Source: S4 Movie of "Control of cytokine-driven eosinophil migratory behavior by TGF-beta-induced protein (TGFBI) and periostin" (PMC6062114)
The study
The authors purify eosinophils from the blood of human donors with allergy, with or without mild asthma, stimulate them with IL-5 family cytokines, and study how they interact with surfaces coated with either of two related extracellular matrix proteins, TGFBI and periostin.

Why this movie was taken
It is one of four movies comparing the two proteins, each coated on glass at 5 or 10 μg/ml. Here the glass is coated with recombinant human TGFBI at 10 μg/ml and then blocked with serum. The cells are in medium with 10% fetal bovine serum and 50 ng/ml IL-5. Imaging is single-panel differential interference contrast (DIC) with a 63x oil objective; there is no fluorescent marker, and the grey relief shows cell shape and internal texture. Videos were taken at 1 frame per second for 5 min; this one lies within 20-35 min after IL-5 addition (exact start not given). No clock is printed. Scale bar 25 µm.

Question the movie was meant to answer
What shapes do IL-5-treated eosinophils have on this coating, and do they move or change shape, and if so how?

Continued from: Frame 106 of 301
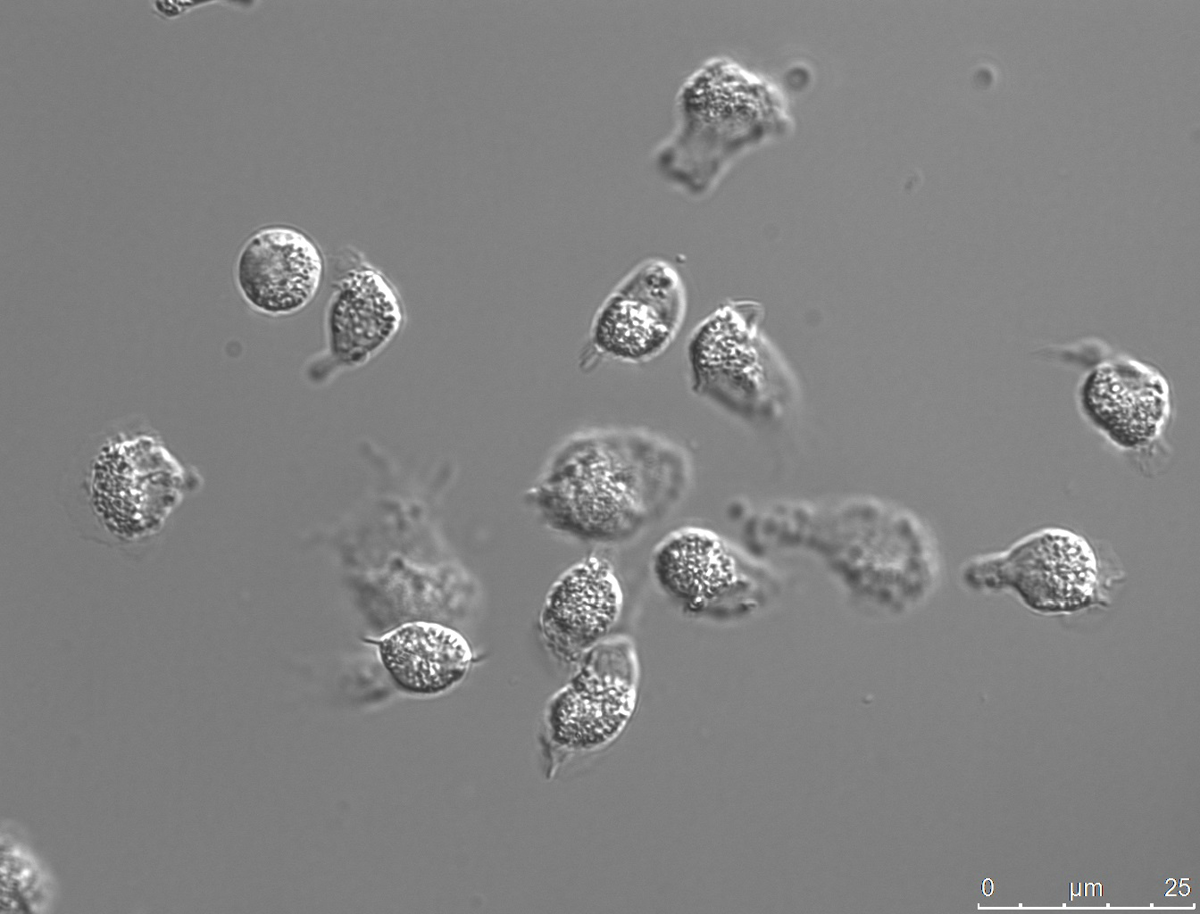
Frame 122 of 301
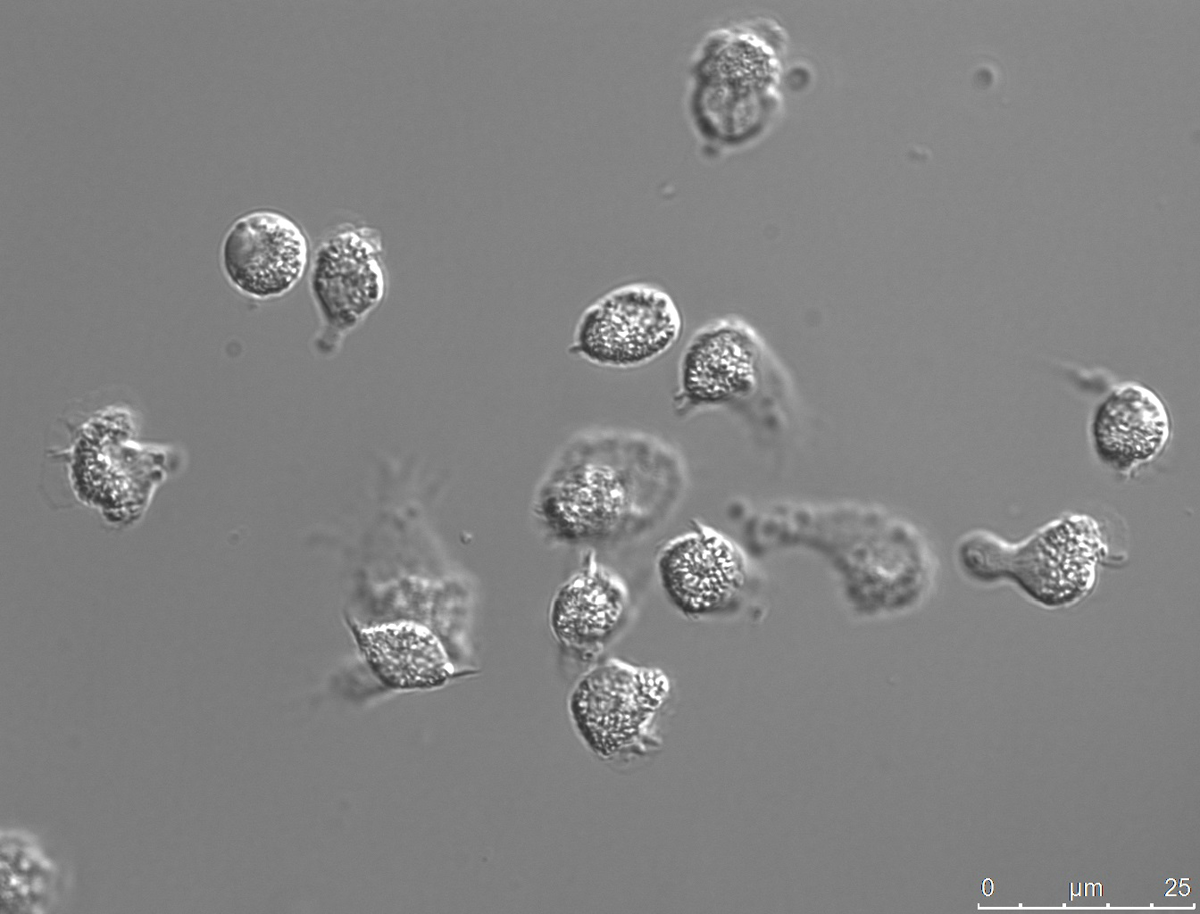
Polarity in these eosinophils is proving erasable: a cell can dismantle its axis and build another within seconds. In the rounded pair, the lower cell squeezes in its clear rear lobe over about 8 s, becomes nearly round, then raises a ruffled, granule-filled front on a different side. Contraction probably collapses the old axis before actin assembles at a new site. The spindle above the cluster loses its granule-clear division with little travel, so that sorting was not a commitment to crawl. Its neighbour withdraws its upper point while spikes grow at the opposite end.

Crawling continues elsewhere. The uppermost cell draws in its base as its front advances, each by roughly 5 µm, leaving a lobed clear area behind its granules, which favours the trailing-nucleus reading. The crawler beside the sphere advances about 4 µm, and the sphere shifts about 3 µm alongside it. The sphere stays round, its granule-poor patch still on the leading side, so it is not crawling like its neighbours; nudging or drift would fit.

The crawler right of the cluster stalls, its rear pinched into a knob, perhaps held by adhesion. The lower-left spindle regrows opposed spikes.

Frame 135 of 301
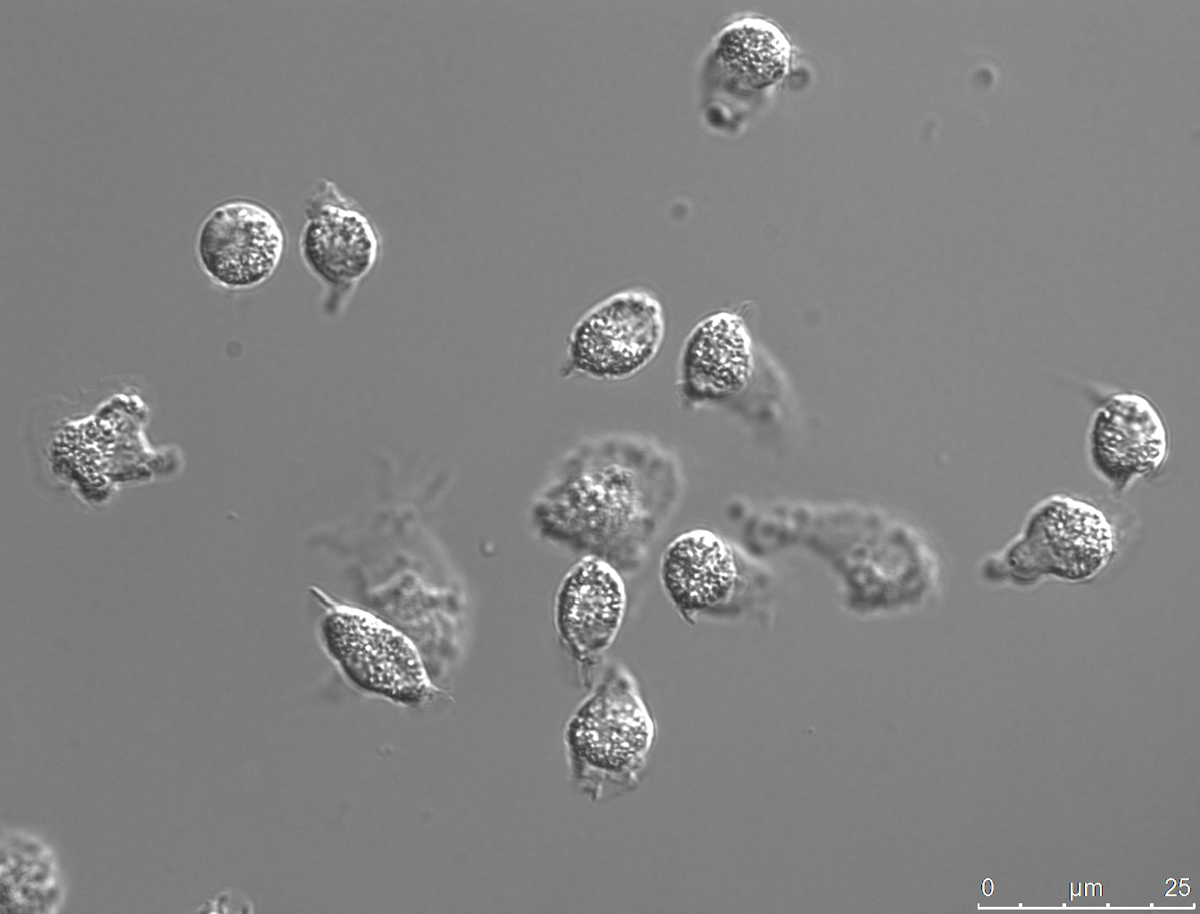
Eosinophils are relocating their protrusive sites more than they are travelling. In the rounded pair, the upper cell withdraws its top spike within about 5-7 s, then grows a process at the opposite end. The lower cell's ruffle moves from its side to its base as its other end tapers. The round cell beside them also loses one spike and gains another opposite. Actin assembly probably shuts down at one site and restarts elsewhere.

Contraction still dominates in others. The uppermost cell collapses its clear rear to a small knob, pulling in about 4 µm while its front holds still. Right of the cluster, the crawler's pinched knob merges back into its body, leaving a short tail, so the pinch was reversible. The lower-left spindle lengthens, rotates and shifts about 4 µm without losing either spike.

The sphere moves about 3 µm while a gap opens between it and the crawler, so drift now seems likelier than my nudging explanation. It stays round, with its granule-poor patch still leading.

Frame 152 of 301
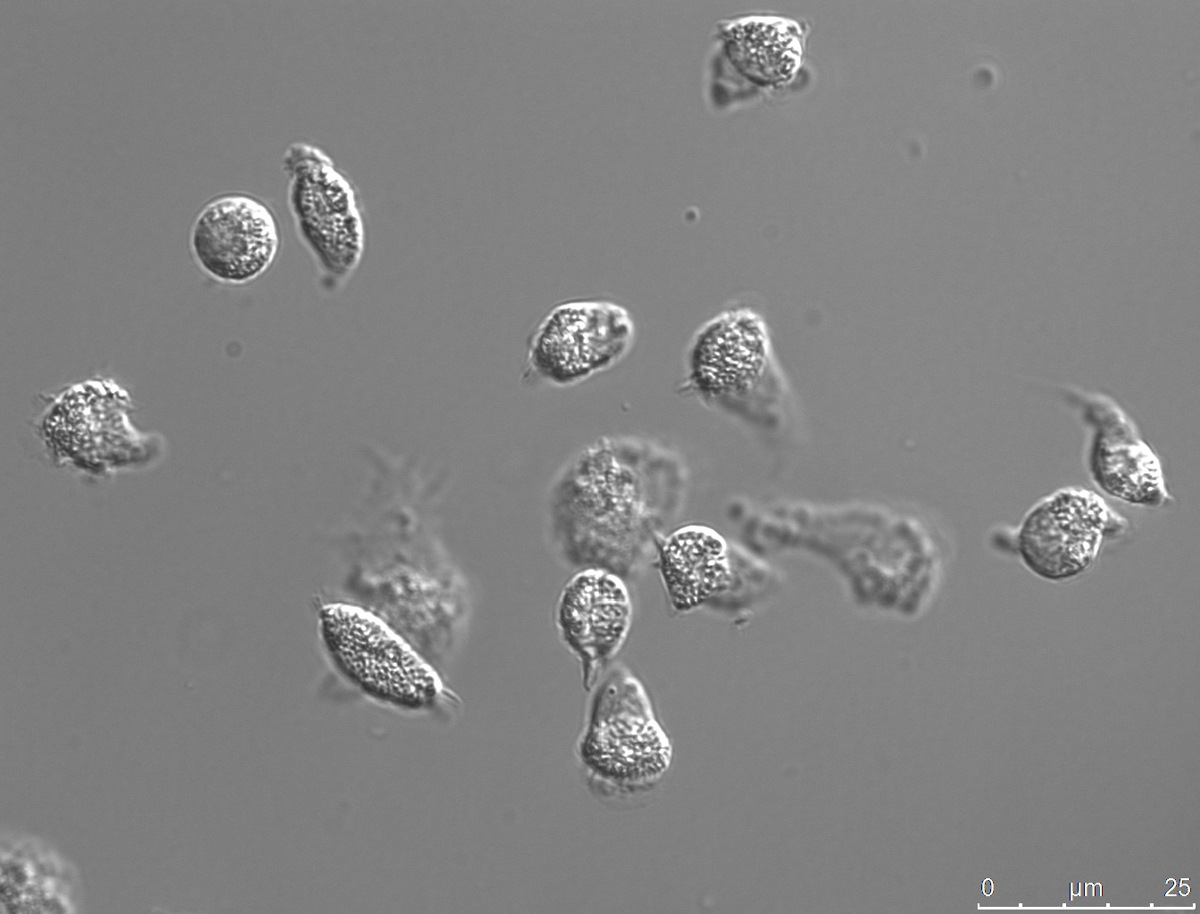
Several eosinophils rebuild polarity in a consistent order: a protrusive site forms, granules sort toward it, and travel follows slowly or not at all. In the rounded pair, the lower cell packs granules behind the ruffle it had already moved to its base, leaving a clear, probably nuclear lobe opposite, yet advances only about 2 µm. Above the cluster, the left cell moves about 4 µm toward its spiked end, clear region trailing. The crawler beside the sphere fills its former ruffle with granules and becomes a spindle, its front advancing about 5 µm and its tail 3-4 µm, so protrusion and retraction are nearly matched.

The far-right cell instead stretches from round to almost twice its length, its granular body shifting away from a thin upper stalk that is probably still anchored. The round cell by the cluster becomes angular, extending spikes toward the flat cell. The lower-left spindle largely loses one spike without moving, so having a single dominant spike is not enough for crawling. The sphere shifts under 1 µm.

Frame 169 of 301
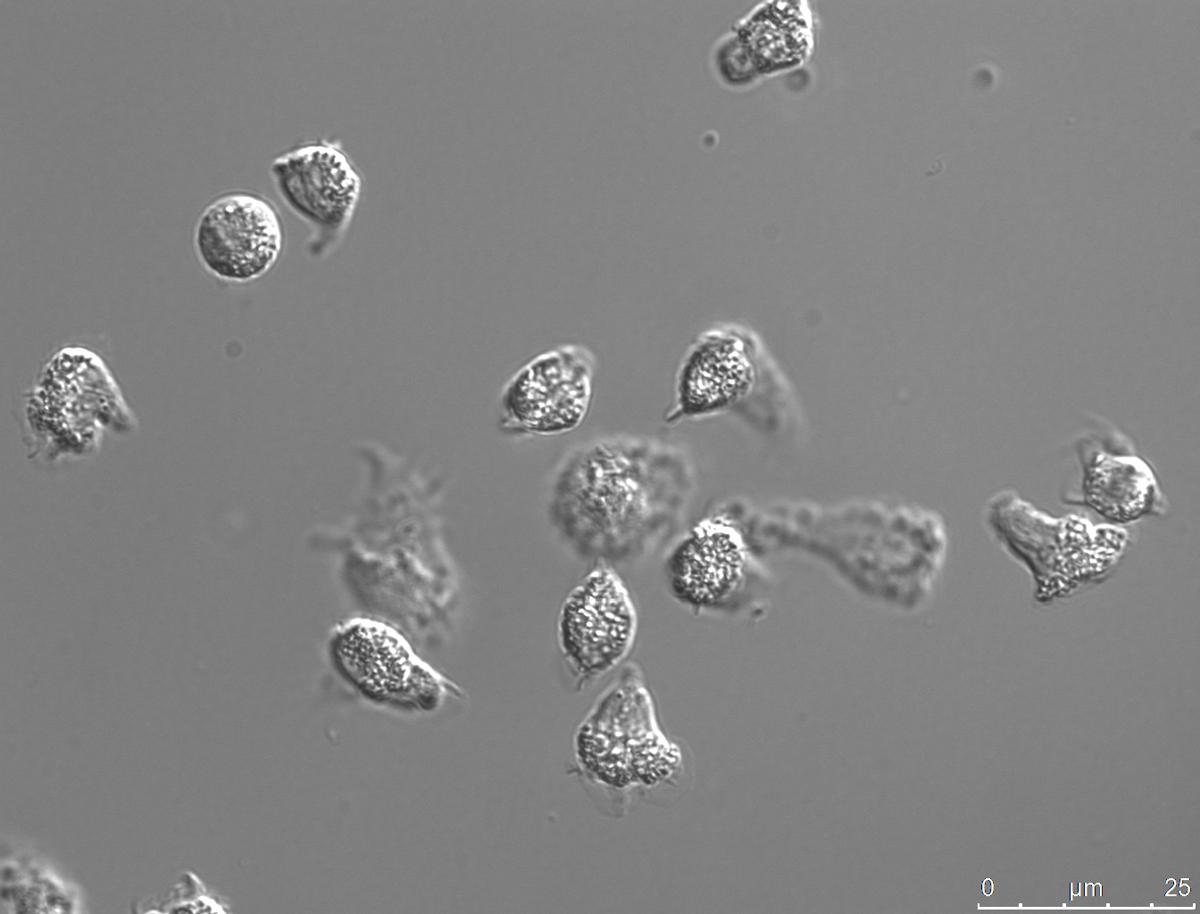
Contraction now reshapes several eosinophils locally, without committing them to travel. The lower-left spindle squeezes a knob from its spiked end within about 6 s, then blends it back into a taper. The knob still carries granules, though they look softer than in the body, so a transient contractile waist with cytoplasm bulging past it fits better than displaced nucleus. In the far-right pair, the upper cell reels in its thin stalk by about 4 µm while its body shifts only 2-3 µm, supporting release of an anchored tail. Its lower neighbour does the reverse, going from round to a flattened, three-pointed shape with granules on one side.

Above the cluster, the left cell makes a spike first, then moves about 6-7 µm (roughly 23 µm/min), fastest at the end, its clear region trailing. The angular cell loses its spikes, rounds up, then ruffles elsewhere. In the pair below, the upper cell grows a second point opposite the first, while the lower cell splits its granular front behind a thin veil and stalls. The sphere stays round and nearly in place, its granule-poor patch still visible.

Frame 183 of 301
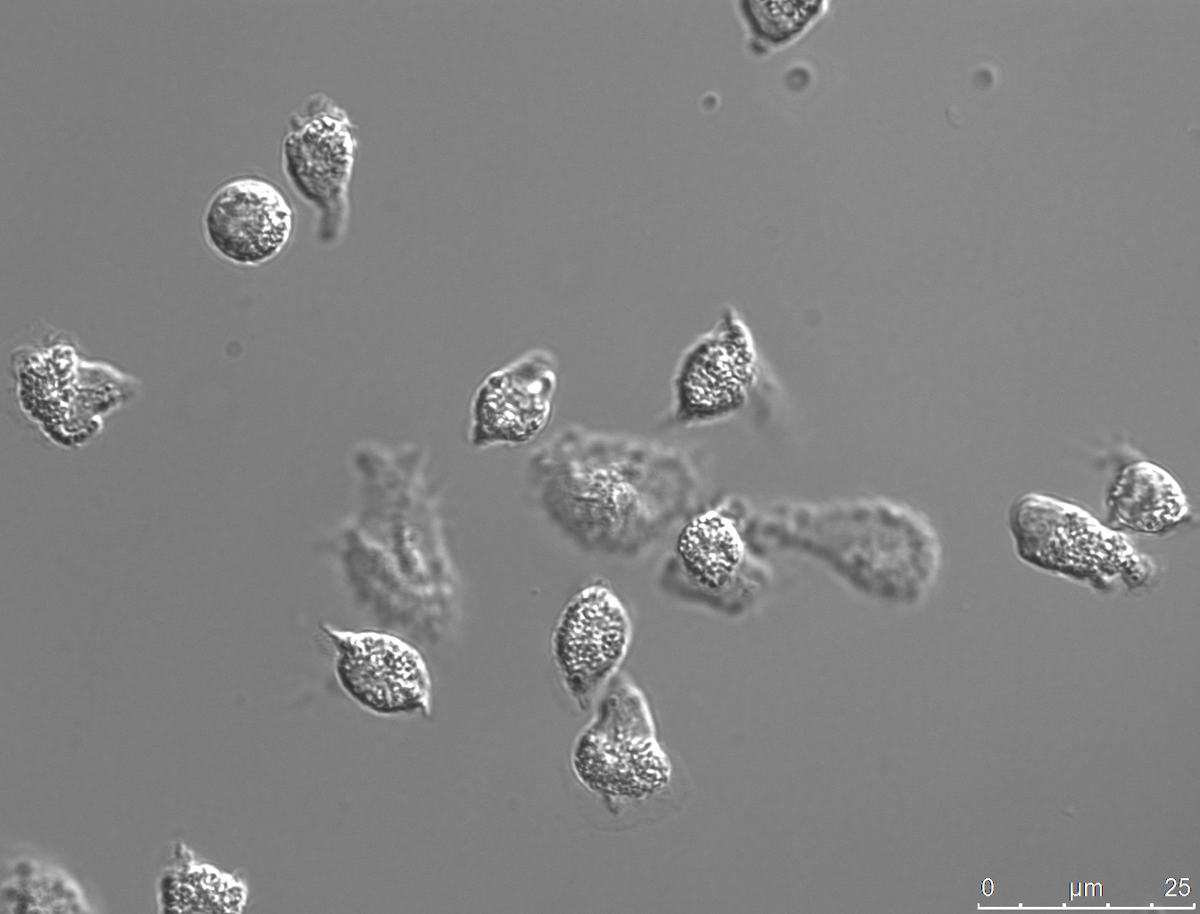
Several eosinophils consolidate divided or many-pointed shapes into a single axis. In the lower pair, the lower cell's two granular lobes merge into one front behind a thin veil, leaving a clear neck, yet it barely advances. The far-right three-pointed cell draws in its corners and becomes a rod with granules at one ragged end, so contraction probably remodels it more than crawling does.

The crawler beside the sphere converts polarity into travel: its front moves about 5 µm while its tail follows by only 2 µm, stretching the cell. The sphere shifts 2 µm the same way, so nudging and drift both remain possible. The left cell above the cluster moves about 4 µm, its enlarged clear region trailing.

The lower-left spindle absorbs its knob within about 5 s, then grows a spike at its opposite end. The rounded cell by the cluster shows a wider blurred skirt as its sharp body shrinks. It has kept a spread, out-of-focus base since the start, so contents are probably shifting from the raised body into that base.

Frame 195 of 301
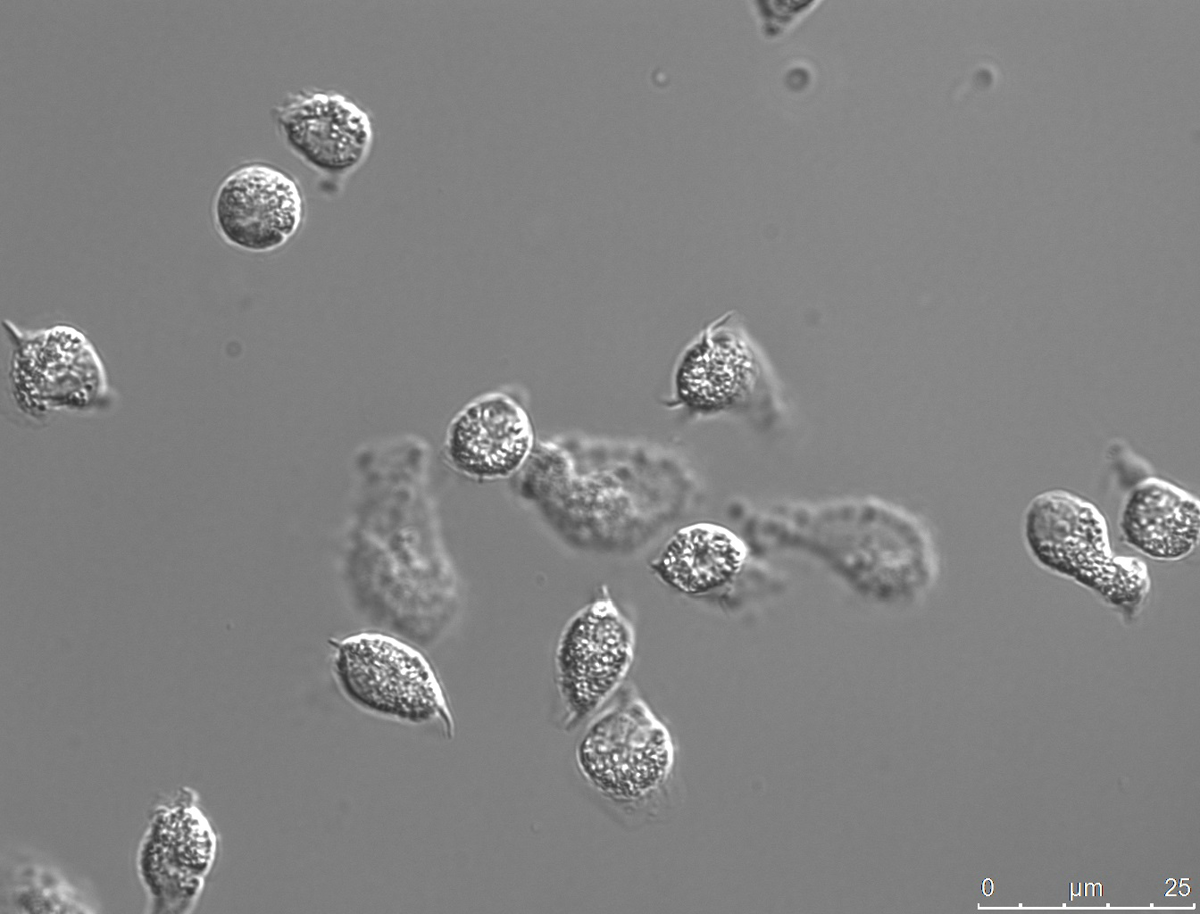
Several eosinophils are collapsing their long axes, mainly by pulling in the rear. The crawler beside the sphere draws in its tail by about 5-6 µm while its front barely advances, finishing the stretched phase; its ruffle then shifts to one side. In the lower pair, the lower cell absorbs its clear neck and its granules redistribute as it rounds, though a thin veil persists. The left cell above the cluster moves about 5 µm and loses both its points and its clear region, so travel and loss of polarity can coincide. Contraction probably drives all three.

The large flat cell of the cluster, now the uppermost cell there that is still spread, pushes a lobe to meet that rounding neighbour, showing that strongly spread cells still protrude. The far-right rod pinches into a clear lobe and a granular one with little travel.

The rounded cell by the cluster enlarges its sharp body as its blurred skirt shrinks, so exchange between its base and raised body runs both ways. The sphere shifts about 2 µm and stays round, its granules spreading more evenly again.

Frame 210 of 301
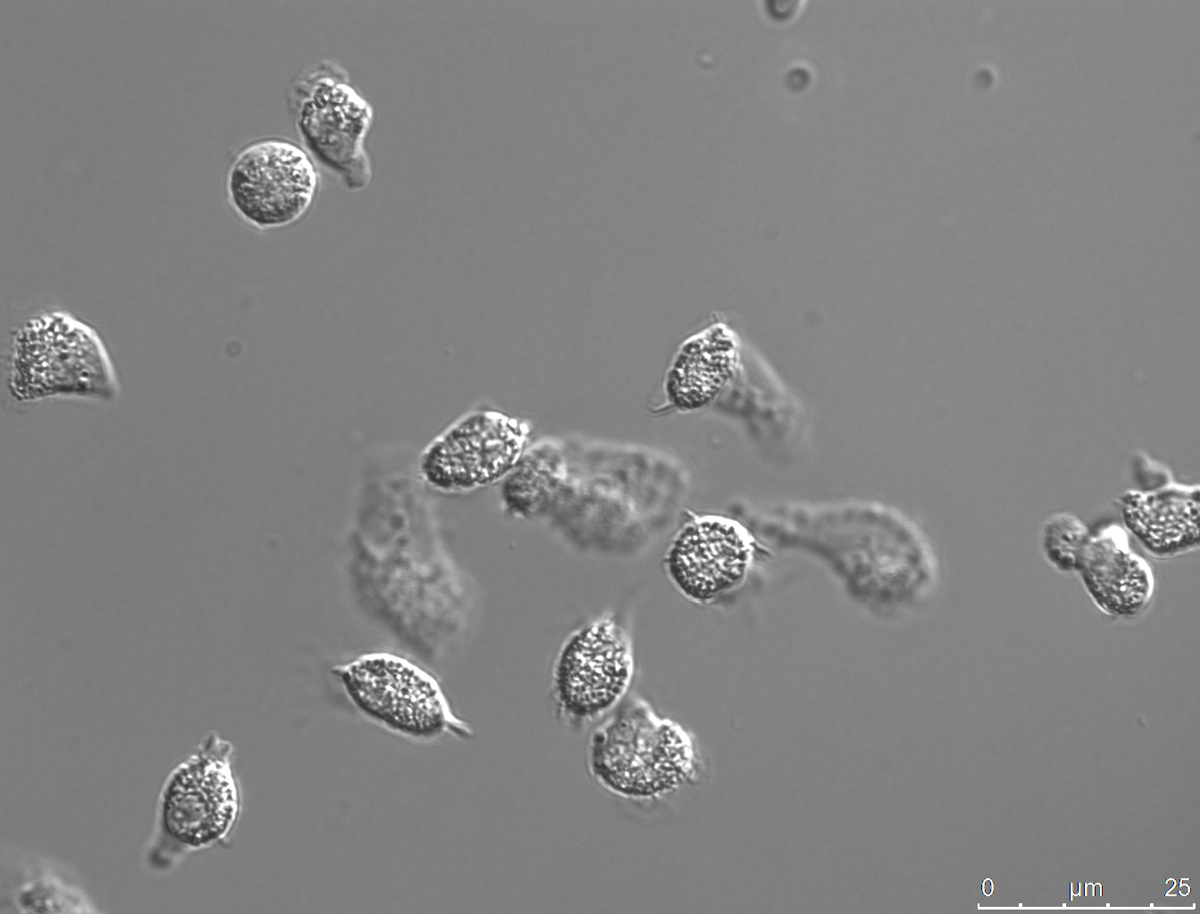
Contraction is transferring eosinophil contents between compartments, most clearly in the far-right rod. Its larger, clearer lobe empties through the narrow waist until only a knob remains, while the granular end swells into the main body with its tip almost fixed. The earlier pinch was therefore probably a squeezing step that relocates cytoplasm, and perhaps the nucleus, before the front travels.

The cell below the lower-left spindle couples both ends: its tufted front advances about 6-7 µm (roughly 26 µm/min) as its granule-poor tail shortens and follows. The crawler beside the sphere re-elongates, a new veiled front gaining about 3 µm while a clear tail stays nearly in place. The sphere shifts about 3 µm the same way, unpolarised; nudging or drift still fits.

The rounded cell touching the upper flat cell spikes away from that contact, then elongates with only about 2-3 µm of travel. In the lower pair, the lower cell crowds its granules toward a new side, again ahead of substantial movement. The spindle keeps both spikes and barely shifts.

